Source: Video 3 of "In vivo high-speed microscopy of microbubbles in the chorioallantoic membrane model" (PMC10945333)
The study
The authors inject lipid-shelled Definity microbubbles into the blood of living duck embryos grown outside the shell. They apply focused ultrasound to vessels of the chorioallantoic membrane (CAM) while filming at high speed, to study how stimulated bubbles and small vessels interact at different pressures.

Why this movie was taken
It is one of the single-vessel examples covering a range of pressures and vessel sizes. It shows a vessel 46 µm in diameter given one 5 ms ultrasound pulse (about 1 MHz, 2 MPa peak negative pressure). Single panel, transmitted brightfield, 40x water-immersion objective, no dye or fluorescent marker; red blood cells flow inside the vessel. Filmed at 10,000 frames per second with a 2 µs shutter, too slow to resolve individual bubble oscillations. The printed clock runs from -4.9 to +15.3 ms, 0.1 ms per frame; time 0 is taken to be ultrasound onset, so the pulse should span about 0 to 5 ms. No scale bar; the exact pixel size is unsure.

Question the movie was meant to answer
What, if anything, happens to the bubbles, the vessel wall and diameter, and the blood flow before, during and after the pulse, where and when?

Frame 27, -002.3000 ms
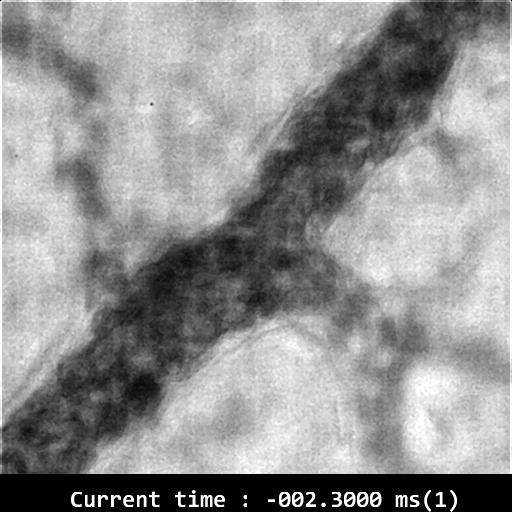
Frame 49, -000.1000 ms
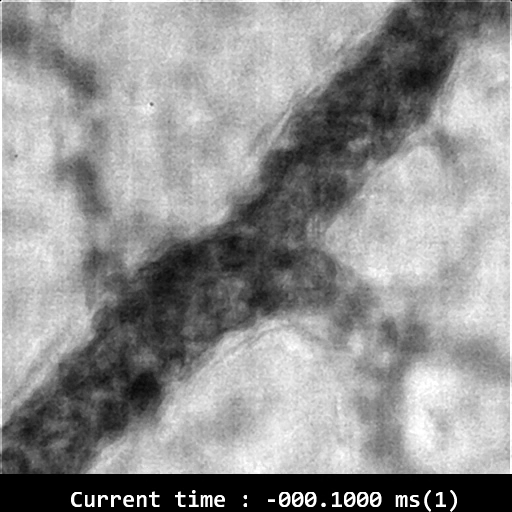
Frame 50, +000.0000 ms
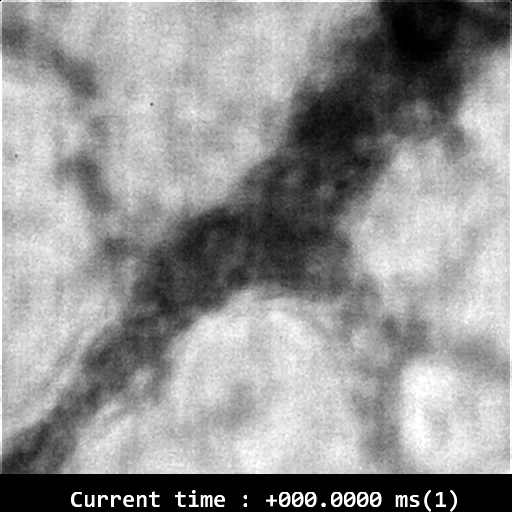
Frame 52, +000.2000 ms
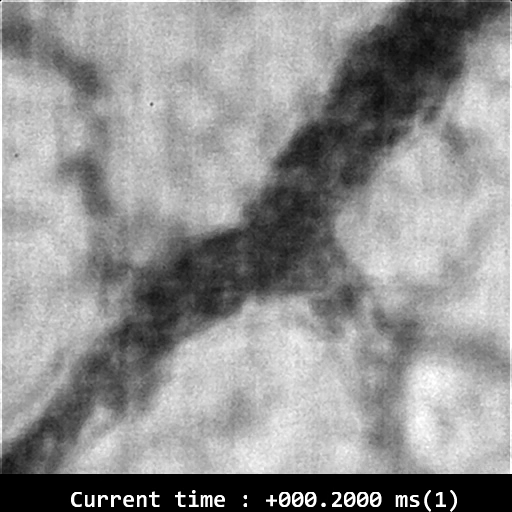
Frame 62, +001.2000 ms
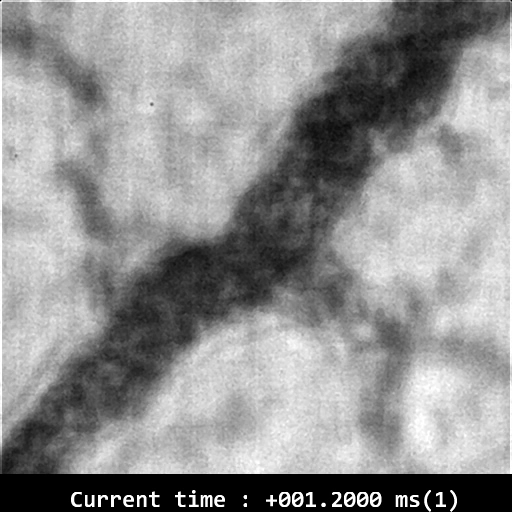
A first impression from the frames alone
Near-collapse of one limb's blood column while the probable bubbles swell the other limb. Seen: between two consecutive frames the upstream blood column falls to about a third to a half of its width along most of its visible length, and to about four fifths at the junction. The only new very dark bodies lie in the other limb, which broadens by about a fifth. Known: bubble-driven distension and invagination are usually described where the bubble touches the wall. Inference: here the narrowing is remote and extended along the vessel. If the section shrank isotropically, it lost roughly three quarters or more of its area, and a fifth of extra width in a bubble-filled limb may not account for that blood. Blood must then have left the field, moved in depth, or been pushed aside by unseen or off-field bubbles, or the tube flattened edge-on. Remote suction collapse of a compliant vessel and expulsion by a second, invisible bubble cloud are both possible.

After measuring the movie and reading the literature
Vessel segment emptied away from the visible bubbles
In one small vessel, within a tenth of a millisecond of the ultrasound starting, one stretch lost about half of its blood width although the only visible bubble-like bodies were some 170-250 µm away, and it then slowly refilled with blood from both ends; why it emptied was not tested.

What caused the narrowing could not be tested, and two tests I first read as support do not decide. The observation itself holds.

At pulse onset the blood column of the lower-left limb falls from 86-94 px to 17-44 px at 3 of 3 stations between two frames; before the pulse the measure varies by under 1 px. A fourth station near the junction depends on threshold. Limb absorbance drops to 0.45, so this is more than edge blur, although focus softens for exactly the 5 ms of the pulse. The only new very dark bodies lie in the other limb, roughly 170-250 µm away if a pixel is about 0.5 µm.

The vessel outline moved, not just the cells. Lines outside the column shifted inward at 2 of 2 readable stations, and nearby tissue moved up to 12 px toward the limb. But the outer span fell by only 15-30%, against 54-66% for the column there. 'One third to one half' therefore describes blood. A constant-wall model fits one station and misses the other.

The blood balance is open. By width squared, the other limb's gain covers 83% of the loss in frame 50 but 22% in frame 51 and 7% in 52. By absorbance it covers about 77% in frame 51, 46% in 52 and 69% in 54. Gas and blur affect both. The first reader's doubt about volume is neither proved nor removed.

From about 0.3 ms, blood enters the emptied limb from both ends and meets inside it, so in the upper-right limb it moves away from the visible bodies. Passive re-expansion is a simple reading. Against it as the whole story, reverse flow is faster far up that limb, which itself re-widens, and inflow does not match volume gain in the first frames. A round section balances better over frames 56-90, a fixed-depth section over all frames.

The authors report the event: Fig. 2C marks constriction and converging flow on this limb with no bubble star. In what I read they do not discuss its distance from visible bubbles; their text has red cells drawn toward bubbles. What is left as new is measurement in one vessel and a possible reading of its reversal.

Of five other movies, one (S4) shows a comparable column drop, 82 to 40 px, but its baseline is noisy, nearer stations narrow too and its wall was breached. S1 shows none. Unseen bubbles at the constricted limb, or flattening in depth, remain possible.

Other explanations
(a) Unseen bubbles in, beside or above/below the constricted limb that expelled the blood and vanished or left between frames: 25%. For: the paper says events at the edge, outside the field or lost from focus are missed; it says red cells converge on bubble sites, and here they converge on this limb. Against: no new dark body there in frame 50 and ordinary minima in 51.
(b) Depth motion or edge-on flattening as the main cause: 15%. For: focus shift for the whole pulse; fixed-depth refill balance fits better over all frames. Against: the focus shift persists to +5.0 ms while width recovers from the next frames; absorbance fell to 0.45 with the width.
(c) Only red cells moved inside an unchanged lumen: 4%. Against: outer lines and tissue moved in. For, in part: the outer span fell only 15-30%, far less than the column.
(d) Smooth-muscle vasoconstriction: under 1%; 0.1 ms is too fast (established knowledge).

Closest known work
Nearest opened: PMC10945333 (source; passages, Figs 2 and 3): the same event reported as segment constriction with converging flow and later dilation. Left as new: the 170-250 µm separation from the visible bodies, the column and outer-line widths, and the time course and place of refill, in one vessel.
PMC11798480 (passages opened): brain-slice microvessels, wall distension at the bubble greater than invagination; citing mesentery invagination work. Local, without blood.
PMC9800738 (passages opened): mouse window chamber, deformation extending well beyond the perivascular space, constriction and dilation within 30 s; slower imaging.
PMC7605868 (abstract only in search): a bubble deforms a gel channel wall by micrometres; local.
Mesentery papers of Chen and colleagues: not found in the open search; known here only as citations.

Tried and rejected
Whole-image shift or splice as cause. Defocus as sole cause. Spot at (170,288) in frame 51 as a resolved bubble. Unchanged lumen.
Withdrawn from my first draft: that the refill balance favours a round section, and that most of the missing blood left the view; the same outputs do not settle either. 
Not usable: S2 and S5 threshold widths where red cells break the column. Velocity at frame 51 is negative along almost the whole axis, the lower-left end included, so it is not convergent; it mixes tissue motion with flow. Outlying velocities remain at frame 56 (x=80: -12.5, correlation 0.60), 60 (x=330: +11.0, 0.84) and 70 (x=480: +5.0, 0.94), probably mismatched windows. Side-branch flow was not measured. A check stopped with an error after printing its sharpness and absorbance results; the tissue shift was redone in a check.
Not run: wall span and flow in S4, widths in S6.

